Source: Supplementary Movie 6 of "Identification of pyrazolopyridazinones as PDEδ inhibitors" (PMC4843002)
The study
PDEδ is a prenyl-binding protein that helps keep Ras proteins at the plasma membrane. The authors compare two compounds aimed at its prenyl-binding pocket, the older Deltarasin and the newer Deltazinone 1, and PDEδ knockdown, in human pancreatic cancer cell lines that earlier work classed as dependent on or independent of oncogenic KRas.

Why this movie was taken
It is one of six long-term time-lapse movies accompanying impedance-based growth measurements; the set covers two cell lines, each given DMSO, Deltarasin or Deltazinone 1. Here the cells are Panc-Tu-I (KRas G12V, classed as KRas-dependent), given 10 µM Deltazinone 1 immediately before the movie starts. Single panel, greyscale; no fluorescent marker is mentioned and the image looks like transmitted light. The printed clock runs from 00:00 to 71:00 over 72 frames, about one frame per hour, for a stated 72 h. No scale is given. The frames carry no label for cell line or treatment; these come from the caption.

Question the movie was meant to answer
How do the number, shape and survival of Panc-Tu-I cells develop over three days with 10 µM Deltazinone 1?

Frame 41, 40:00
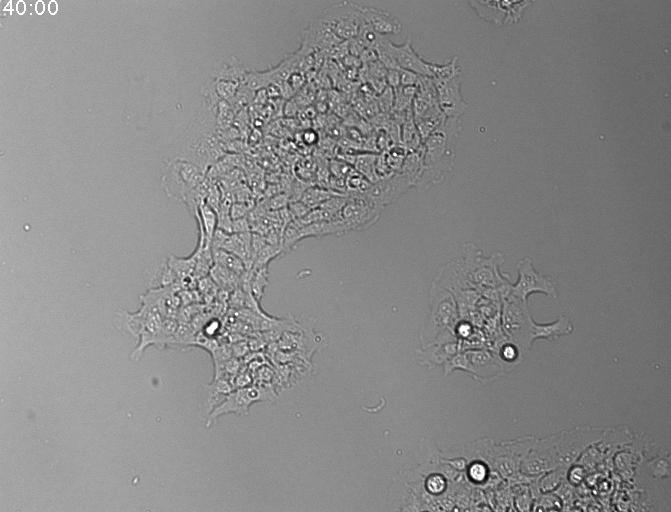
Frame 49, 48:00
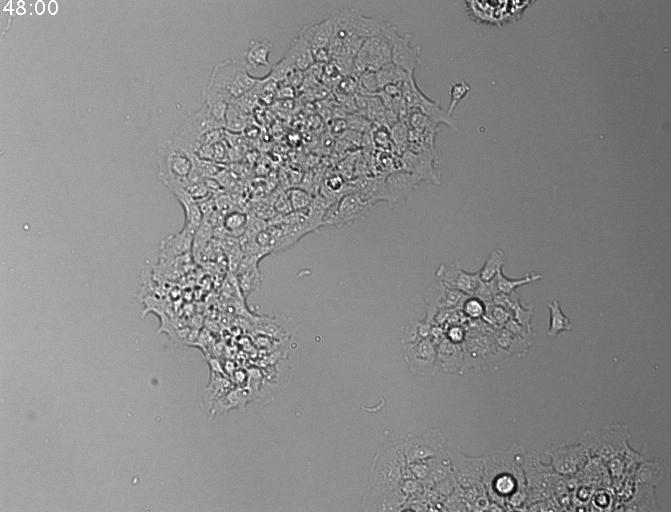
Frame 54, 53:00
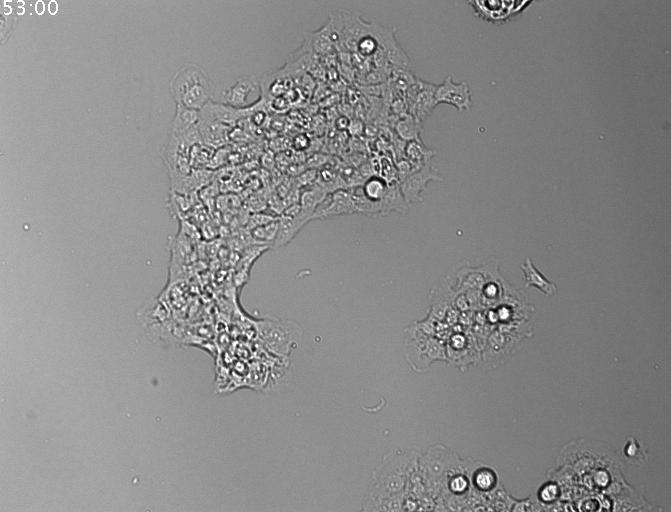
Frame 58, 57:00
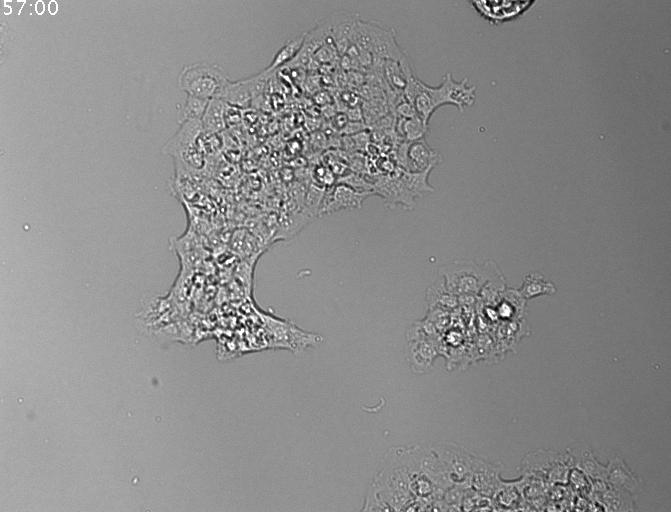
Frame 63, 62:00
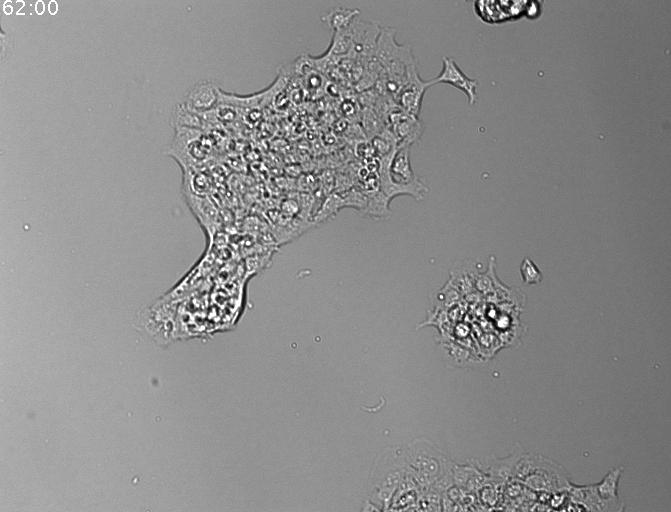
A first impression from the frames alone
Delayed switch from island spreading to retraction, resembling tissue dewetting. Seen in frames: islands gain ground to about 40 h. Thin lamellae then give way to compact, thicker-looking tissue with smooth concave edges, and every island retracts by the end, while most cells remain attached. Companion DMSO cells keep spreading, per the notes. Established knowledge: epithelial islands can pass from spreading to retraction when cell-cell contractility outweighs traction (active dewetting). Inference: the treatment may slowly shift this balance, through weaker Ras-dependent adhesion or protrusion or another PDEδ cargo. The long delay would suit gradual depletion or remodelling rather than acute toxicity. Ageing medium and one field per condition remain caveats.

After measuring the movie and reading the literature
Drugged cancer-cell islands spread, then slowly pull in
In one film of pancreatic cancer cells given Deltazinone 1, three of three measurable cell islands hold or gain ground for about a day and then shrink into compact, more static tissue, while the untreated field keeps spreading; whether the cells are contracting or dying was not tested.

No force, myosin, adhesion or viability measurement exists for this film, and no knockdown was filmed. Tests of mechanism therefore cannot be run. What follows is about shape and area.

Panc-Tu-I cells grow as flat, cohesive islands. With 10 µM Deltazinone 1, three of three measurable islands hold or gain ground for about a day, then lose 40-52% by 66-71 h. A stricter mask agrees. Margins thin out, cells crowd and look granular, and some edges become smooth and concave. Static debris and background noise exclude drift and focus.

The first reader's timing is too late and too sharp. The large island peaks near 26 h and declines from then, fastest after 56 h; islands fall below 90% of their plateau at 41-53 h. Solidity gives no trend, so the concave look is an impression, not a measured change. Islands in one dish are not independent.

The companions help, with limits. Sustained loss is seen in two of two drugged Panc-Tu-I films and none of the other four. With Deltarasin three of four regions shrink; the fourth does not by mask. DMSO cover doubles, although it starts sparser under strict masks. Compaction itself is not drug-specific: two small DMSO islands pull into clumps and re-spread or merge. What distinguishes the drug is that loss is sustained.

Is it dewetting? A reviewed breast-cancer system spreads for a day and retracts over 36 h, so the form is known. I tested whether area loss precedes granularity. In Deltazinone 1 a 5% loss comes first, then both change together. In Deltarasin granularity rises first, and islands end as blebbing clumps. Tissue also becomes static in both, correlation about 0.5 against 0.29 in DMSO. These results favour loss of spreading as part of the authors' toxic response over contraction of healthy tissue. Ras, adhesion or another cargo as cause is inference.

The paper calls the movies cell death and plots falling impedance at 6-24 µM; it does not, in passages read, describe retraction. Its text places death near 30 h and Fig 3e at 12-18 h. At 12-30 h the film shows attached islands near their largest area, but doses, plates and density differ. Since impedance reports net adhesion, lost contact area could contribute to the fall. That caveat is known; its application here is the modest remainder. A viability dye with impedance in one well, then a myosin inhibitor at 48 h, would decide.

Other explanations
1. Active dewetting of living tissue, contractility beating traction (about 17%). For: cohesive islands, taut concave edges, tail drawn in at 59-66 h, small early loss before granularity. Against: solidity has no trend, interior becomes static, Deltarasin granularity comes first; decisive tests (force, ROCK/myosin inhibitor) absent. It may be the mechanical form of the best account.
2. Weaker protrusion or adhesion through reduced Ras signalling (about 8%). For: thin margins lost; S6P phosphorylation falls within 3-8 h in Panc-Tu-I at 20 µM (Fig 4c). Against: taut arcs suggest tension; not separable here.
3. Ordinary reversible pulsing of Panc-Tu-I islands, density, medium age or field choice (about 5%). For: in DMSO two small islands also pull into tight clumps and re-spread (top-left at 14 h, bottom at about 26-30 h), the Deltazinone 1 right island does the same at 4 h, 7,182 px between 15,103 and 17,083, and there is one field each. DMSO starts sparser under strict masks (0.263 versus 0.343). Against: DMSO clumps recover or merge; its isolated top-right island grows 6,190 to 17,655 px.
4. Drift, focus or mask artefact: under 1%.
KRas, another PDEδ cargo and off-target action cannot be ranked.

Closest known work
Nearest opened, same experiment: PMC4843002 (source). Same cells and drug, reported as cell death with falling impedance. Left as new: the islands' cohesive area loss, its per-island timing and its overlap with granularity.
Nearest opened, same behaviour: PMC11378474 (review). Describes Pérez-González et al.: MDA-MB-231 monolayers with induced E-cadherin wet within 24 h, then dewet over 36 h. Same spread-then-retract course; differs in trigger, cells and measured stress. The primary paper was not found or opened.
PMC5833846 (opened): Deltarasin makes A549 cells round and detach at 24 h, with apoptosis shown. Supports the toxic account; no island retraction.
PMC4493546 (opened): cell index reports net adhesion, and reading death from it needs complementary data. The assay caveat is therefore known.
Abstract only: PMC10008632 (contractility-driven clustering of smooth-muscle sheets), PMC9260180 (PDEδ pocket blockade, Rheb and survival).

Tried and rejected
Loose mask including halo, replaced. Round-body counts as proxy for death: responded to texture, dropped. Optical flow: noisy at one frame per hour, tile correlation used instead. Solidity for concavity: no trend. Hourly gain and loss: mask flicker, not used. Switch at 40 h: not supported. 'Retraction before visible death': tested with refractile pixels; mixed for Deltazinone 1, against for Deltarasin. 'Compaction absent in DMSO': wrong, transient clumping occurs in small islands. The Deltarasin left region does not shrink net by mask; small-region values can include neighbours and blebs.

